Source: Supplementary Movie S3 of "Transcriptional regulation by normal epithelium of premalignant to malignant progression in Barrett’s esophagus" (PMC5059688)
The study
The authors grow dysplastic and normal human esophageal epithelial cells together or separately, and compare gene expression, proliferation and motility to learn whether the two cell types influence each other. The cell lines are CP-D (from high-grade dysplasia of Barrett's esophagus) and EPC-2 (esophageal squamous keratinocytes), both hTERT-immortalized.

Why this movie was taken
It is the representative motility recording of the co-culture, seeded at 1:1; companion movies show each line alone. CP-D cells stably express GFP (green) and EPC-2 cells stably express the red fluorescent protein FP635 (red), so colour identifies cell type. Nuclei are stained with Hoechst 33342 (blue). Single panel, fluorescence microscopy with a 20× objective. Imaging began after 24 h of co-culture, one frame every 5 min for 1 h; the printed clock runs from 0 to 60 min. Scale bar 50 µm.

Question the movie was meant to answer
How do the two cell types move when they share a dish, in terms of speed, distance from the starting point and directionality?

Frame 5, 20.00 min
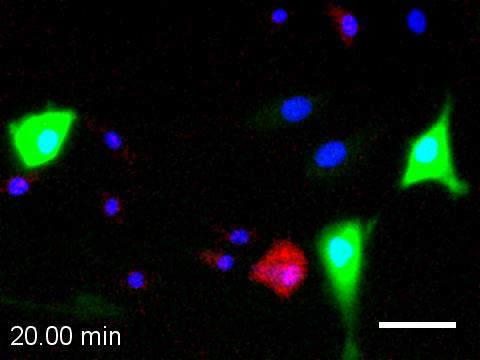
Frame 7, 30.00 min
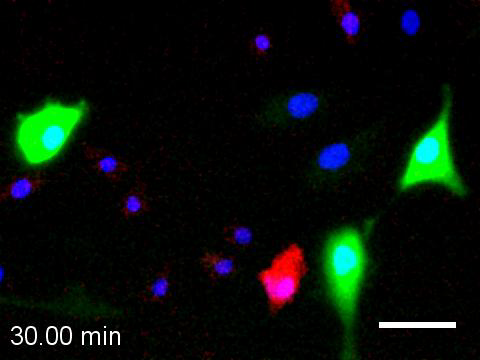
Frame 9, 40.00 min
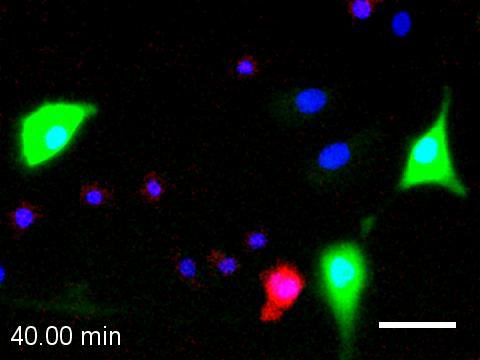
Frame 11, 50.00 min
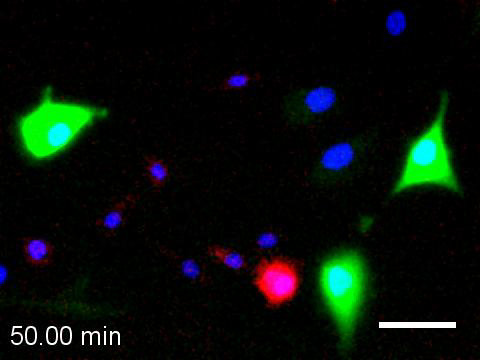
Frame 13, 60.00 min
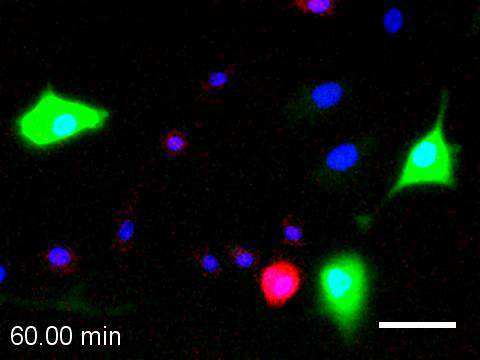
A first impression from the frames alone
Two EPC-2 cells circle each other through roughly 145° and later seem joined by a faint FP635 arm. Seen: at 25 min C lies almost directly below A. They come closest at 30 min, with nuclei about 30 µm apart, then swing around one another. By 60 min C is above and ahead of A. From about 35 to 50 min the nuclear distance stays near 36-43 µm while the pair axis keeps rotating the same way. From about 45-50 min A has a faint FP635 streak pointing roughly at C. The streak lengthens to about 25 µm by 60 min as the pair separates, and A slows to under 1 µm/min in that last step. The notes treat the two tracks as independent. Inference: a thin adhesion or retraction fibre could link the cells, make them pivot and finally hold A back. Mutual repulsion after a close pass, or two independent curved tracks, would look similar.

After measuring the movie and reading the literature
Two passing cells swing round without visible link
Two normal esophageal cells pass about 31 µm apart and their line of sight turns through 146° along an unusually wide arc, but the faint arm that one of them later grows stops short of the other, so no link between them is seen.

The first reader said that two dim EPC-2 cells, A and C, circle each other through about 145° and end up joined by a red arm. The tether could not be tested directly: the label is cytosolic, sampling is 5 min, and there is one pair.

The geometry is right. The cells come within 30.7 µm at 30 min, their axis turns 146° between 25 and 60 min, and from 35 to 50 min they stay 36-43 µm apart while turning 69°. The arm is also real: red signal exceeds background strips in frames 9-12, and the arm reaches about 35 µm in frame 13.

'Joined' is not seen. In 5 of 5 arm frames the signal falls to background before C, although at looser thresholds the arm comes within 9 µm of C's nucleus in frame 11. Most of the swing precedes a clear arm. In the last step C leaves at undiminished speed and A moves away from C. A was as slow at 10-25 min, when its two arms pointed elsewhere, so slowing does not require a tether. Points in the tether's favour are the arm's aim at C in frames 11-13, its lengthening, and A's small component toward C in two earlier steps.

The total angle is ordinary: a straight relative path between the same end points also turns 146°, and 4 of 12 other close passes, all in monoculture, turn at least 100°. The path shape is not ordinary. This is the only one of 13 passes that bows outwards; the other 12 bow inwards. Randomised tracks match both rotation and plateau in 0.56% of passes. Because the pair was chosen after viewing, this suggests but does not show mutual steering, and the other passes argue against steering as a general EPC-2 habit. A nearby CP-D cell, 24 µm from A's nucleus as it turned, may have contributed.

Two supports in my first draft failed. The link between elongation and slowness is strong in A, but the median correlation in seven other cells is only -0.14. Cell 12's arm, offered as unpartnered, in fact points roughly at A. One S2 tail remains an unpartnered example.

The source paper shows only population averages where I looked (Figures 4, 6, S3). Turning before touching is already described for keratocytes (PMC6396918). What is left is one possible EPC-2 example, of low interest.

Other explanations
1. Mutual steering without visible contact (repulsion, substrate strain, unlabelled lamellae touching), about 45%. For: outward bow, plateau unmatched by any other pair closer than 68 µm, null 0.56%. Against: one pair; 0 of 12 other EPC-2 passes bow outwards, so it is not a general EPC-2 habit here.
2. Chance curvature of independent tracks, about 35%. For: rotation of at least 146° in 2.2% of randomised passes (0.9% when the minimum is 25-36 µm), with 18 close pairs to select from. Against: joint match only 0.56% (0.44% in the narrower band).
3. A deflected by the neighbouring CP-D cell, about 10%. A's nucleus is 24 µm from the GFP edge at frame 8, when it turns. Against: does not explain C's curve.
4. Tether that pivots the pair and holds A, about 10%. For: arm aims at C in frames 11-13, lengthens as they part, and A has a small component toward C in two steps (+2.9, +3.0 µm). Against: gap, timing, and last step above. An unlabelled or unresolved fibre is not excluded.

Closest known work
PMC6396918 (opened at passages), nearest: pairs of keratocytes on soft gels turn before touching, including one turning in the wake of the other. Same: crawling cells turn at a distance. Differs: fish-type keratocyte assay with traction data on compliant gelatin, weaker on stiffer gel; here one human EPC-2 pair in a culture dish, no force data. Left as new: only that one EPC-2 pair may do something similar.
PMC4398973 (opened at passages): colliding Drosophila hemocytes are linked by an actin fibre under tension, then recoil. Same: link then separation is what was proposed. Differs: overlap and laser cutting shown there; here a gap and no recoil seen at 5-min sampling.
PMC3773336, PMC5161303 (search results only): collision outcomes on micropatterns.
PMC6997949 (search result only): thin intercellular connections.

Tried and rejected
Withdrawn from my first draft: (a) 'A elongated-slow cycle is how these cells behave'. A's own correlation holds by two methods (rho -0.90; -0.80), but in the other 7 measurable cells the median rho is -0.14, with 3 of 7 at or below -0.5. It is a description of A, not a general rule, and cause is untested. (b) 'Cell 12 grows an arm toward nobody'. By eye in a check its arm in frames 10-11 points up and left, near 210°, and A lies at 212-214°, 59-65 µm away; the automated arm peak there caught neighbour 13 instead. Cell 12 is not an unpartnered control. (c) 'The swing is what any close pass gives': true of the angle, not of the bowed path.
Tether continuity: no signal reaching C. Arms aimed at nearest neighbours: 24% of 51 other cell-frames within 30° v 17% by chance, inconclusive, not independent, and the measure catches neighbouring bodies. Constant-distance arcs: 41 of 1264 four-frame segments over all separations match range and arc length; under 80 µm only this pair and four S2 segments at 68-79 µm with 34-40°. First tracking script failed. Extents near 32.4 µm are the search limit and were not used for other cells.

